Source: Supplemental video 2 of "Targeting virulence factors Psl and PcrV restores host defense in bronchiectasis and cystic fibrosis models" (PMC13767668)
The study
The authors put P. aeruginosa embedded in agarose beads (about 40-100 µm sieve range) into mouse lungs by the oropharyngeal route, film immune cells in the living, anaesthetised, ventilated animal through a suction-stabilised lung window, and test antibodies against two bacterial virulence factors.

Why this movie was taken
It is part of characterising the bead infection model, at 7 days after infection; no antibody treatment is mentioned. Green: fluorescent P. aeruginosa. Blue: alveolar macrophages, labelled with a phagocytic dye given into the airway beforehand. Red: neutrophils (tdTomato under Ly6G control in the authors' Catchup reporter mice; the strain is not restated for this movie). Single merged view, spinning-disk confocal, 10x objective; the general method is z-stacks 50 µm deep in 5 µm steps. The printed clock runs from 0 to about 2 h 1 min, about 30 s per frame. Scale bar 100 µm.

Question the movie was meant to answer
At this stage of infection, how do alveolar macrophages and neutrophils move and behave relative to the bacteria, and is there any uptake?

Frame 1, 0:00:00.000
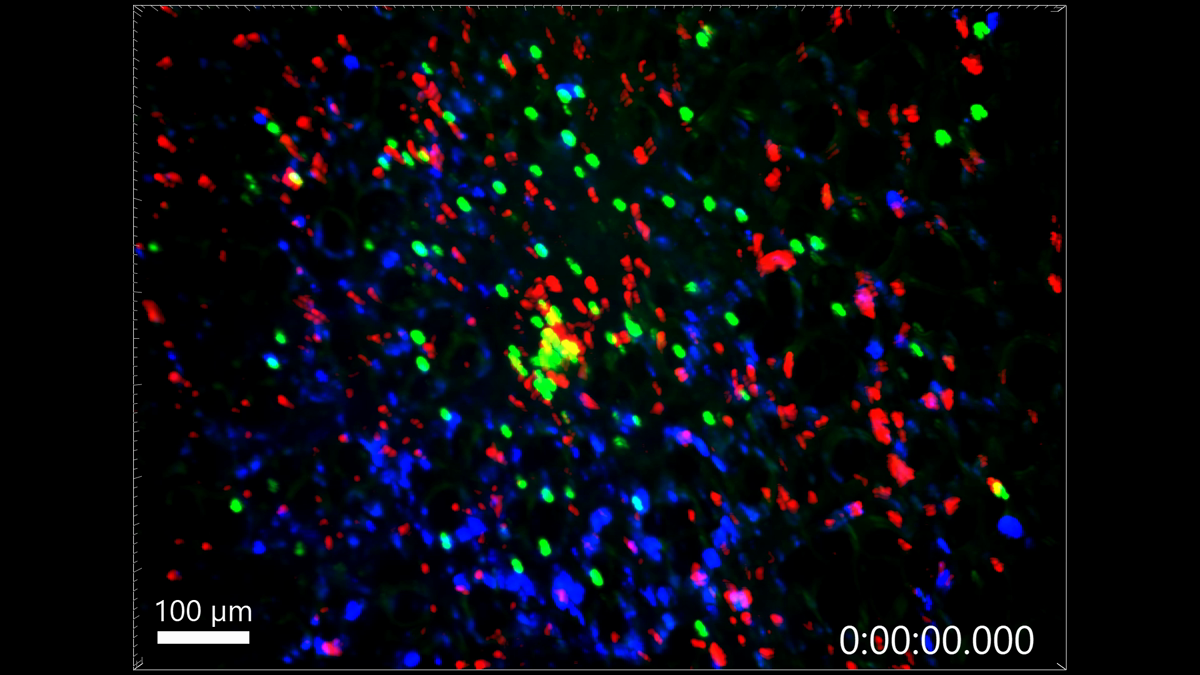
This is the living, ventilated lung, where air-filled alveoli (dark, rounded spaces with faint walls) are patrolled by resident alveolar macrophages. These cells normally crawl over the epithelium and clear inhaled particles, and when bacteria outlast them, neutrophils are recruited from the blood. Agarose shields P. aeruginosa from early clearance, so the infection can persist. The movie will test whether, at day 7, these phagocytes still move, gather on bacteria and take them up.

The infection is established and already heavily infiltrated. One bacterial mass, roughly 50 by 100 µm, is about the size of a bead and probably marks a bead or the colony from one, with neutrophils crowded around and partly over it. Other neutrophils are scattered through the tissue or clumped at distant sites, so recruitment is not confined to this focus. Macrophages are densest in the tissue to one side of it rather than packed around it.

Many separate bacterial signals are about 10-15 µm long, far larger than one bacillus. They could be microcolonies or bacteria-loaded cells, although autofluorescent cells are possible. Some overlap macrophage or neutrophil signal, but through a deep stack overlap may only mean stacking. Uptake and motility therefore remain open until cells are followed over time.

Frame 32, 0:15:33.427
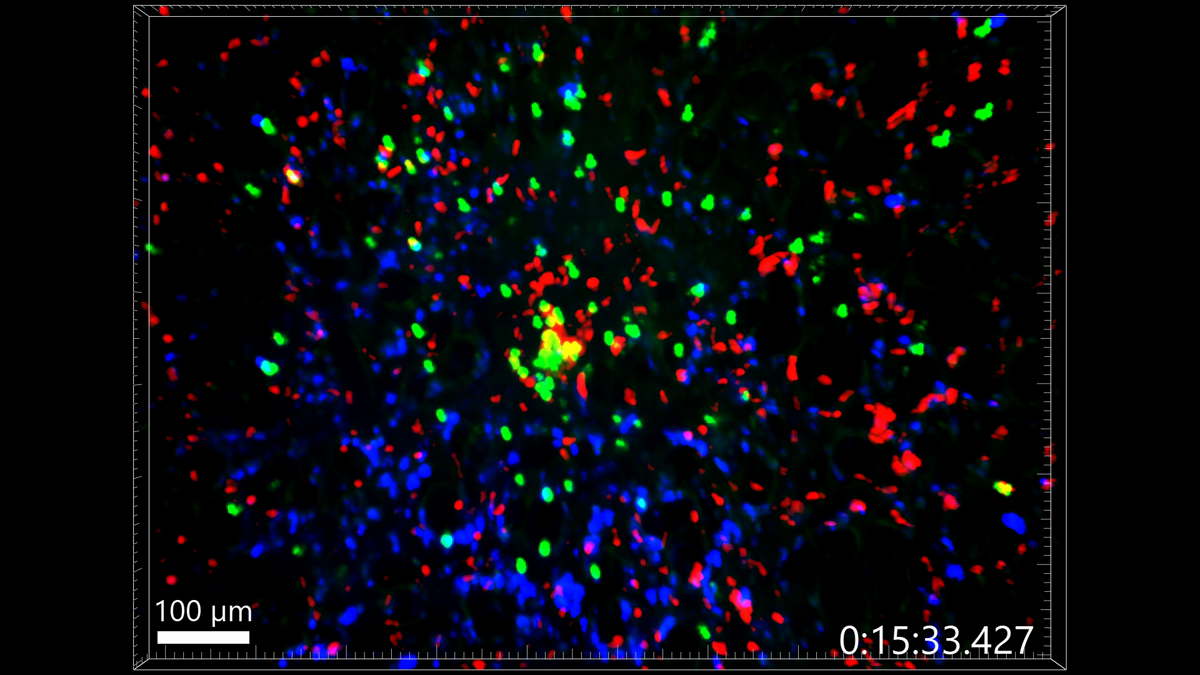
The two phagocyte populations are behaving differently. Neutrophils keep rearranging: many single cells between the alveoli change position, appear or disappear within minutes, and some stretch into elongated shapes, as crawling cells do. Some of that turnover may be passage through vessels or out of the imaged depth. Macrophages, and most of the scattered bacterial signals, largely hold the same pattern apart from small shifts shared by the tissue. The macrophages are probably adhering to alveolar walls and surveying locally.

The central bacterial mass keeps its size and outline, and neutrophils remain around it without a clear net increase. Neutrophil clusters beside distant alveoli also persist while their outlines change, so some cells are retained while others move. Agarose or biofilm may keep the mass too large to engulf.

A few bacterial signals stay overlapped with a neutrophil or macrophage throughout. Lasting overlap makes chance passage less likely and fits stable contact or earlier uptake, but no bacterium is clearly seen entering a cell.

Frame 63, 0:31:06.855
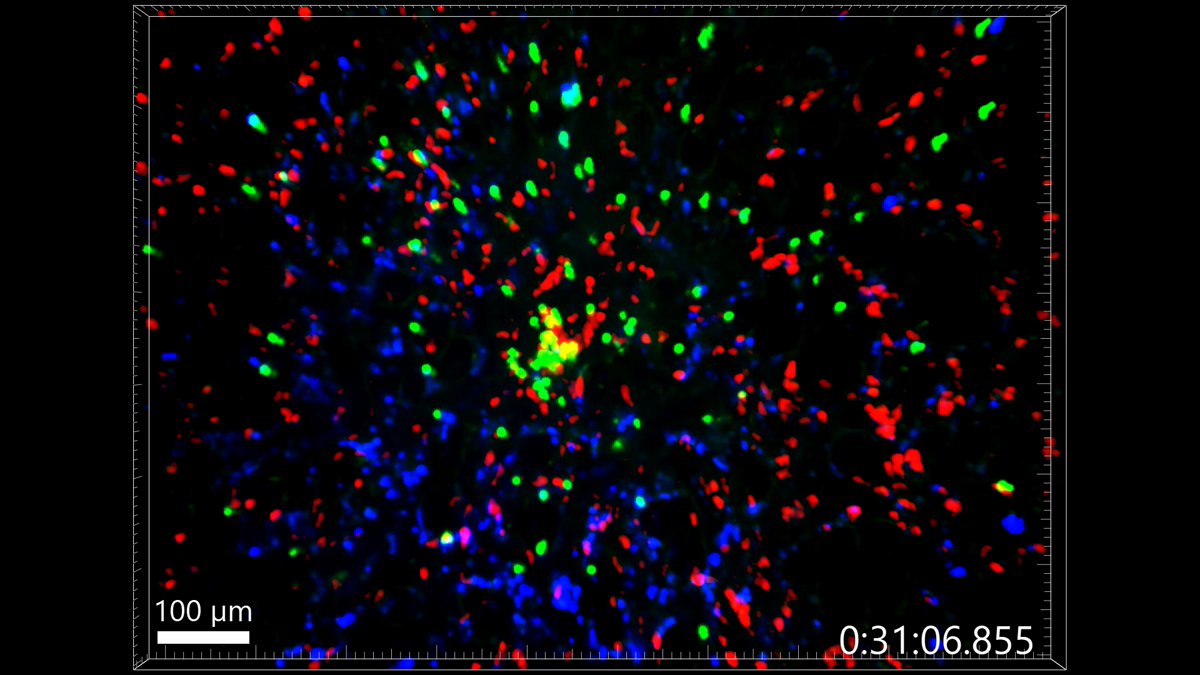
Neutrophils keep patrolling rather than converging on the main bacterial mass. Single cells continually change position and shape, and they look more numerous in the tissue around the distant clusters. Those clusters persist but become more lobed, as if cells within them were rearranging. Extra cells could come from recruitment or clusters loosening, though a change in imaged depth could also contribute.

Neutrophil contacts with the smaller bacterial signals vary in duration. Some overlaps appear and are gone within minutes, leaving the bacterial signal in place, which fits passing neutrophils that probe without removing it. One small signal between alveoli stays overlapped with neutrophil signal for most of the interval, and another, already overlapping a macrophage, gains a neutrophil overlap. These could be sustained contact or uptake, but no engulfment or carrying away is resolved.

Macrophages remain largely in place, and the central mass keeps its outline with neutrophils against it, so local crowding has not visibly cleared it.

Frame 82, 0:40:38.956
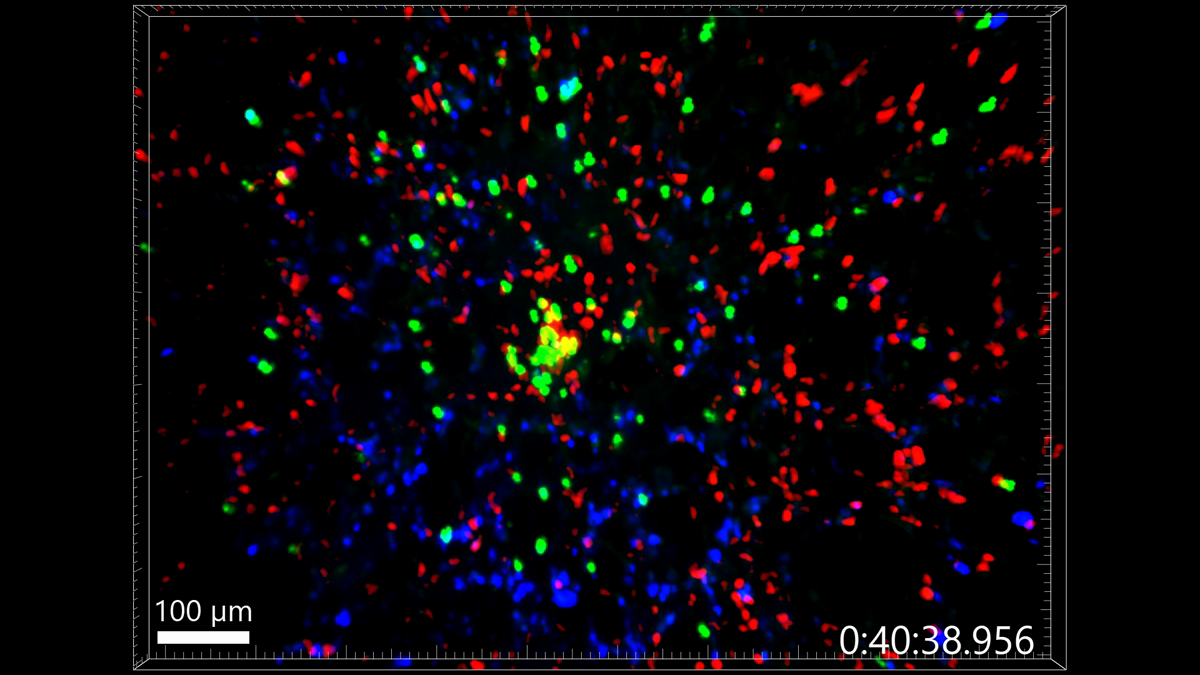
Neutrophils are gathering and dispersing locally rather than building a steady swarm on the main bacterial mass. In the tissue between it and the lung periphery, their numbers rise midway through the interval and then fall back. A small group forms there within the last few minutes, while one distant cluster loosens into single cells. This probably combines crawling, vascular transit and changes in imaged depth.

Contacts with small bacterial signals now separate more clearly. The macrophage-associated signal that had gained neutrophil overlap loses it but keeps the macrophage overlap, so that neutrophil contact was temporary. The signal between alveoli, and another farther out, keep recurring or lasting neutrophil overlap, which fits sustained contact or uptake that has already happened.

Beside the main mass, some bacterial signal newly overlaps neutrophils, perhaps loaded cells arriving or fragments being taken up, but no engulfment is resolved. The mass itself persists, and macrophages remain largely stationary.

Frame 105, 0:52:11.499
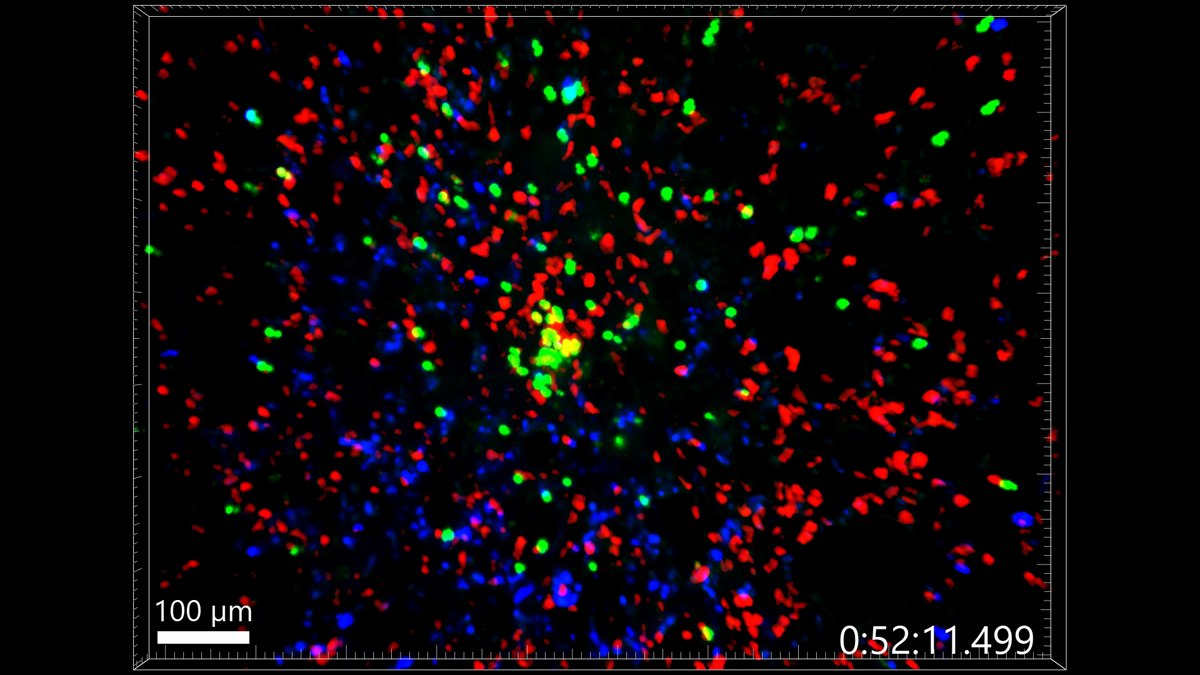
Neutrophils are now accumulating across the inflamed tissue, not only shuffling within it. The rise is clearest over the last several minutes in the septa between the main bacterial mass and the distant alveoli, where scattered cells merge with the existing clusters and line the edges of the air spaces. Single neutrophils also become more numerous on the opposite side, so the mass is not the only target. This probably reflects neutrophils arriving from capillaries and being retained by widespread inflammatory signals, although faint macrophages also become easier to see in places, so some of the gain may be a change in imaged depth.

More neutrophils produce more contacts. A few small bacterial signals that were free gain neutrophil overlap late on, while the outer signal keeps its neutrophil throughout, supporting stable attachment or earlier uptake. The contact between alveoli weakens and returns, which fits repeated probing better than completed uptake. Macrophages and the main mass stay in place, with no visible clearance.

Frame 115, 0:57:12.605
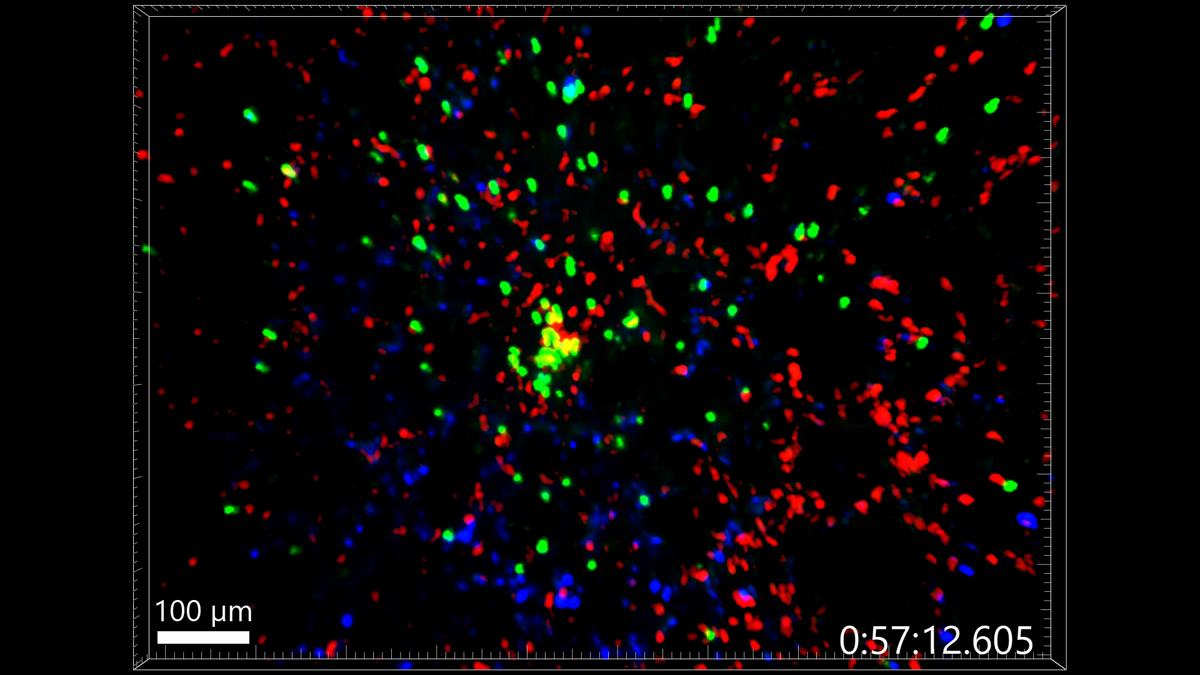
The neutrophil rise of the previous minutes holds around the distant alveoli but seems to reverse on the macrophage-rich side, where neutrophils thin progressively, most sharply in the last minute. The normally sedentary macrophages fade there too. Their joint loss suggests that part of this tissue moved out of the imaged depth, rather than that both populations migrated away. In the steadier tissue around the distant alveoli, neutrophil numbers stay about a quarter above those at 0:40, and their clusters persist and keep changing outline, so accumulation and local retention are better supported there.

Contacts with small bacterial signals continue to diverge. One just beside the main mass gains neutrophil overlap early and keeps it, while one farther toward the alveoli repeatedly overlaps neutrophil signal, then ends free and still present. The first fits attachment or uptake, the second probing without removal. Some neutrophils near the mass stay stretched in one place, perhaps following septa or capillaries. The mass itself keeps its outline, so there is still no visible clearance.

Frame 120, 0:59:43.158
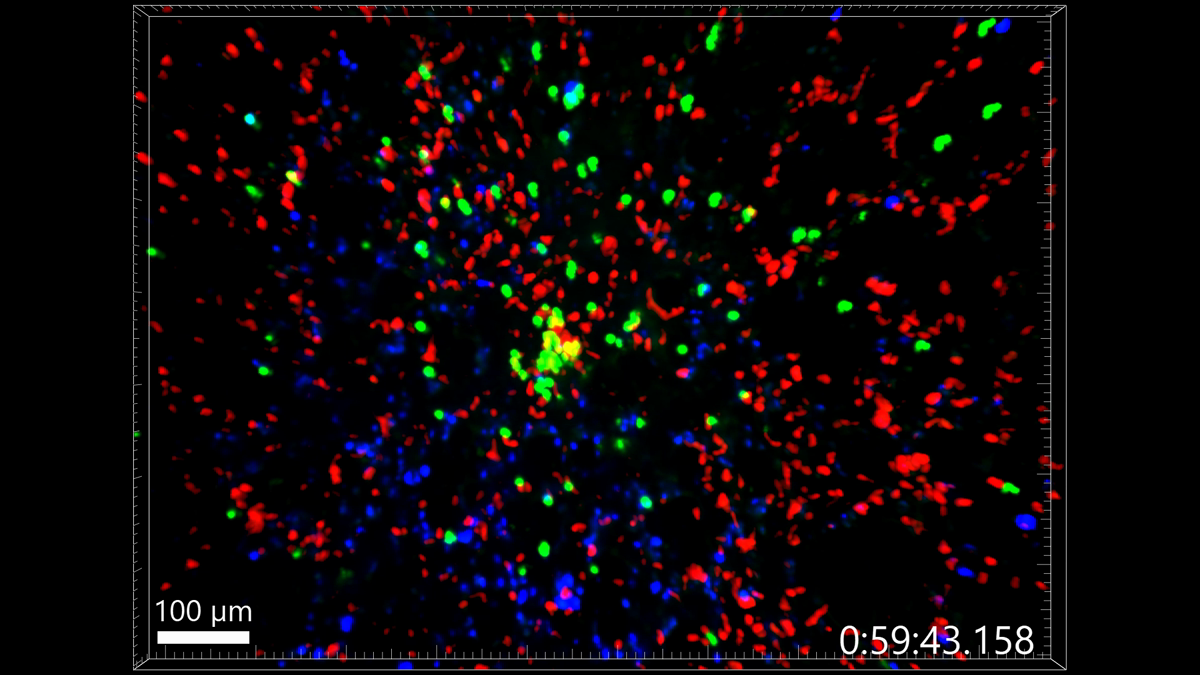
The neutrophils and macrophages that had faded together on the macrophage-rich side reappear together within about a minute, dip, and recover again. Resident macrophages could not leave and return that fast, so this supports tissue moving through the imaged depth, and frame-to-frame neutrophil counts on that side are a poor guide to recruitment. Around the distant alveoli, where the tissue looks steadier, neutrophils instead edge up by roughly 15%, which continues the earlier accumulation.

There neutrophils also show real local turnover. A group builds within a minute beside a small bacterial signal on the alveolar edge, overlaps it, then breaks into single cells, leaving the signal in place: a brief gathering that did not remove it. Another signal nearer the main mass gains a neutrophil about a minute in and keeps it, while one of a neighbouring pair is touched only briefly. The outermost signal keeps its neutrophil alongside, now looking more like attachment than completed uptake. The main mass is unchanged, and no engulfment is resolved.

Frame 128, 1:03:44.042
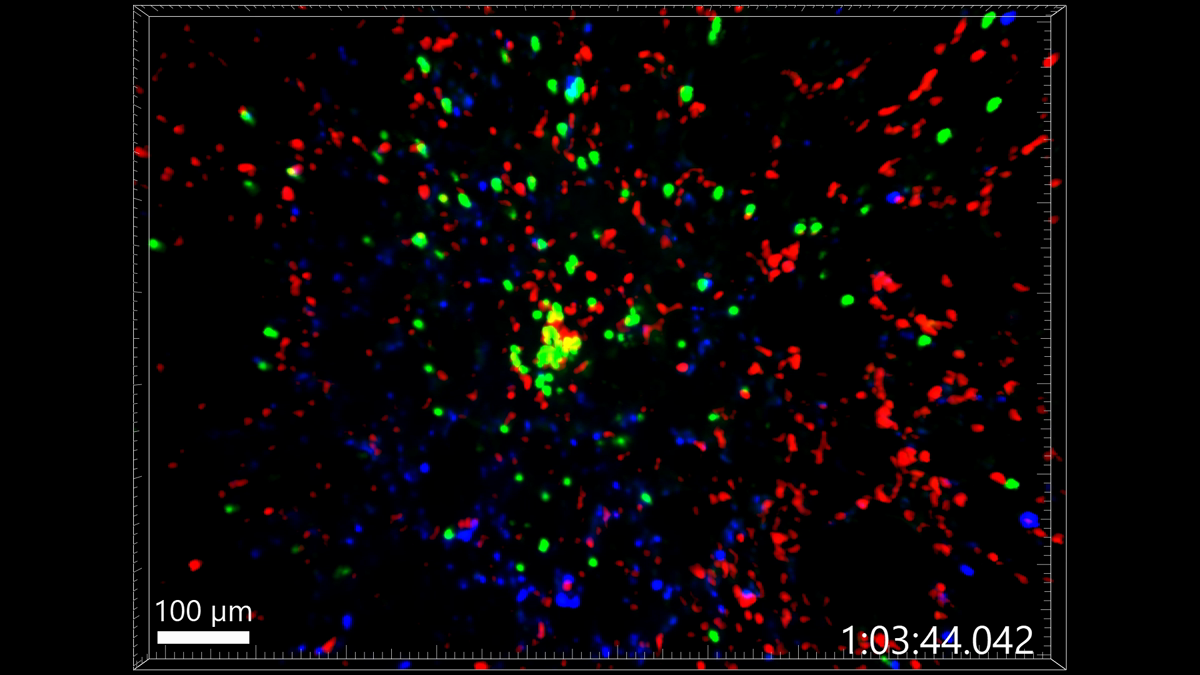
Neutrophils gather and disperse around the distant alveoli within minutes. Over about two minutes they form a chain along one air-space edge, linking a cluster to a single bacterial signal, then thin to a few cells, leaving the signal in place. Neighbouring clusters persist but spread or break up, which fits crawling cells being held only loosely by local cues. In the septa toward the main mass, neutrophils peak early and then decline. The sharp last drop, with macrophages fading too, probably reflects depth again rather than a mass exit.

That shift cannot decide uptake. Several bacterial signals that overlap macrophages stay bright as the macrophage signal weakens, but they are close to display saturation and hide a modest loss, while some dimmer bacteria nearby do fade with the macrophages. The pairs also keep their positions, so stable association, stacking and earlier uptake all remain possible. One small signal in the septa keeps recurring neutrophil overlap, but its brightness fluctuates without lasting loss. The main mass is unchanged.

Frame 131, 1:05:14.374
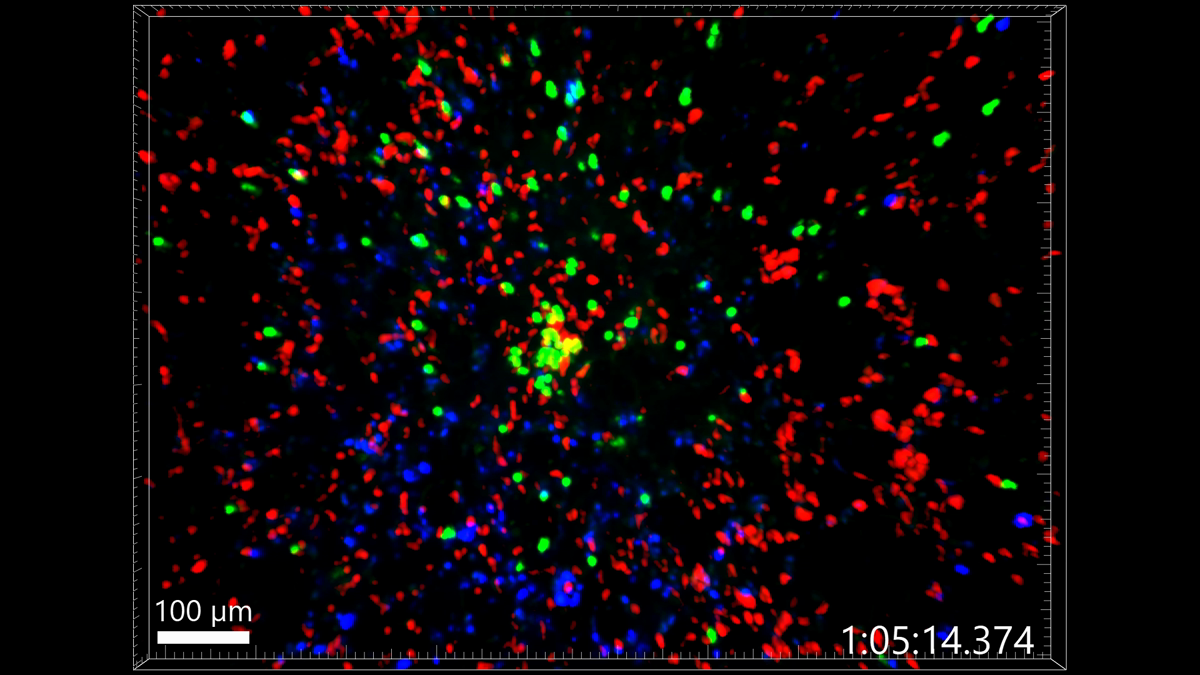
The joint return of neutrophils and macrophages across the macrophage-rich side, building steadily over about 90 seconds, again fits tissue coming back into the imaged depth. Stationary resident macrophages could not repopulate it that quickly, so this is not evidence of a recruitment wave. One outlying bacterial signal regains macrophage overlap as the macrophages return, suggesting a stable neighbour or host cell whose visibility varies, but not proving uptake.

Around the distant alveoli, the neutrophils rearrange more convincingly. Two clusters become more compact, while the cells linking another to the bacterial signal on the air-space edge disperse, leaving one neutrophil against that signal. Neutrophils are probably being held at several local sites, perhaps by adhesion and signals from neighbouring neutrophils, rather than drawn to each visible bacterial deposit.

Two bacterial signals in the septa gain neutrophil overlap for about half a minute, then lose it and remain, which fits brief contact or passing overlap. The outermost signal keeps its elongated neutrophil alongside. The main mass persists, with no engulfment resolved.

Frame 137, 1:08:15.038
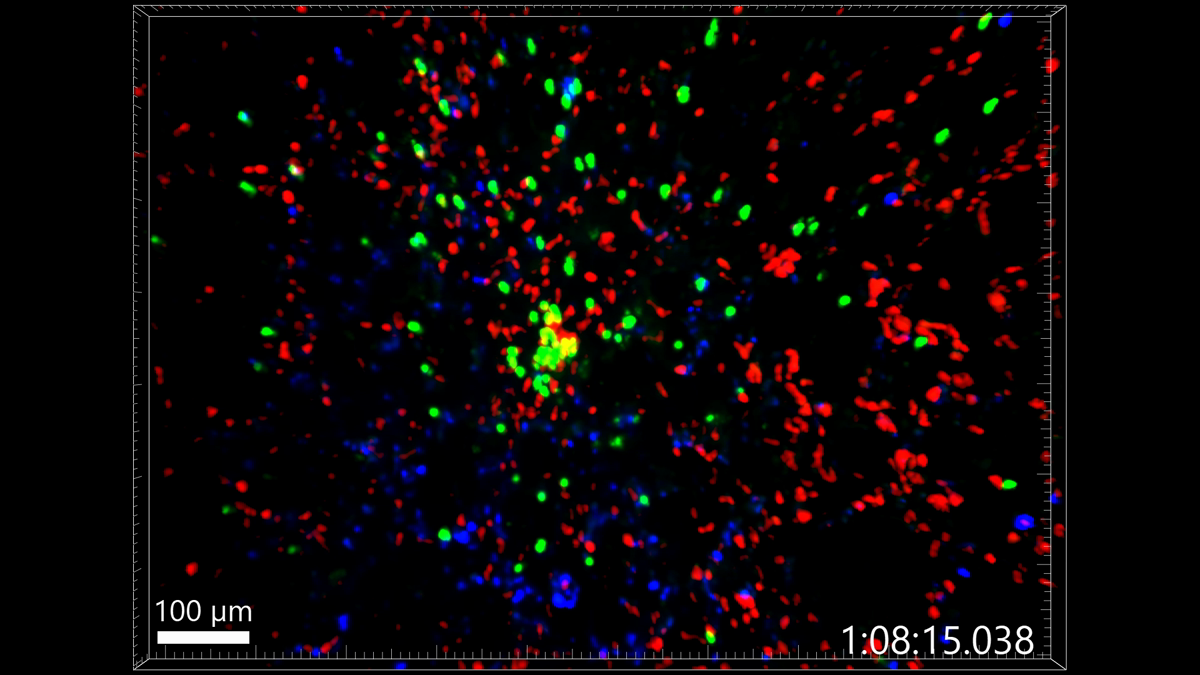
Neutrophils regroup around the distant alveoli, where cells that had dispersed reassemble into an elongated chain along the air-space edge, next to the same bacterial signal as before. A chain has now formed here again after breaking up, which suggests that local cues or the septal and capillary layout repeatedly channel cells there. The signal nevertheless stays bright. A neighbouring large cluster loosens, while a compact one nearer the main mass persists.

On the macrophage-rich side, neutrophils thin gradually and then drop sharply in the last 30 seconds. Macrophages and several outlying bacterial signals dim with them, so all three fading together again points to tissue leaving the imaged depth rather than emigration or bacterial killing.

Between that side and the main mass, one bacterial signal gains neutrophil overlap within 30 seconds and holds it for about two minutes before it weakens. Another, overlapped for most of the interval, ends largely free and still present. Both fit temporary contact better than completed uptake. The main mass keeps its outline.

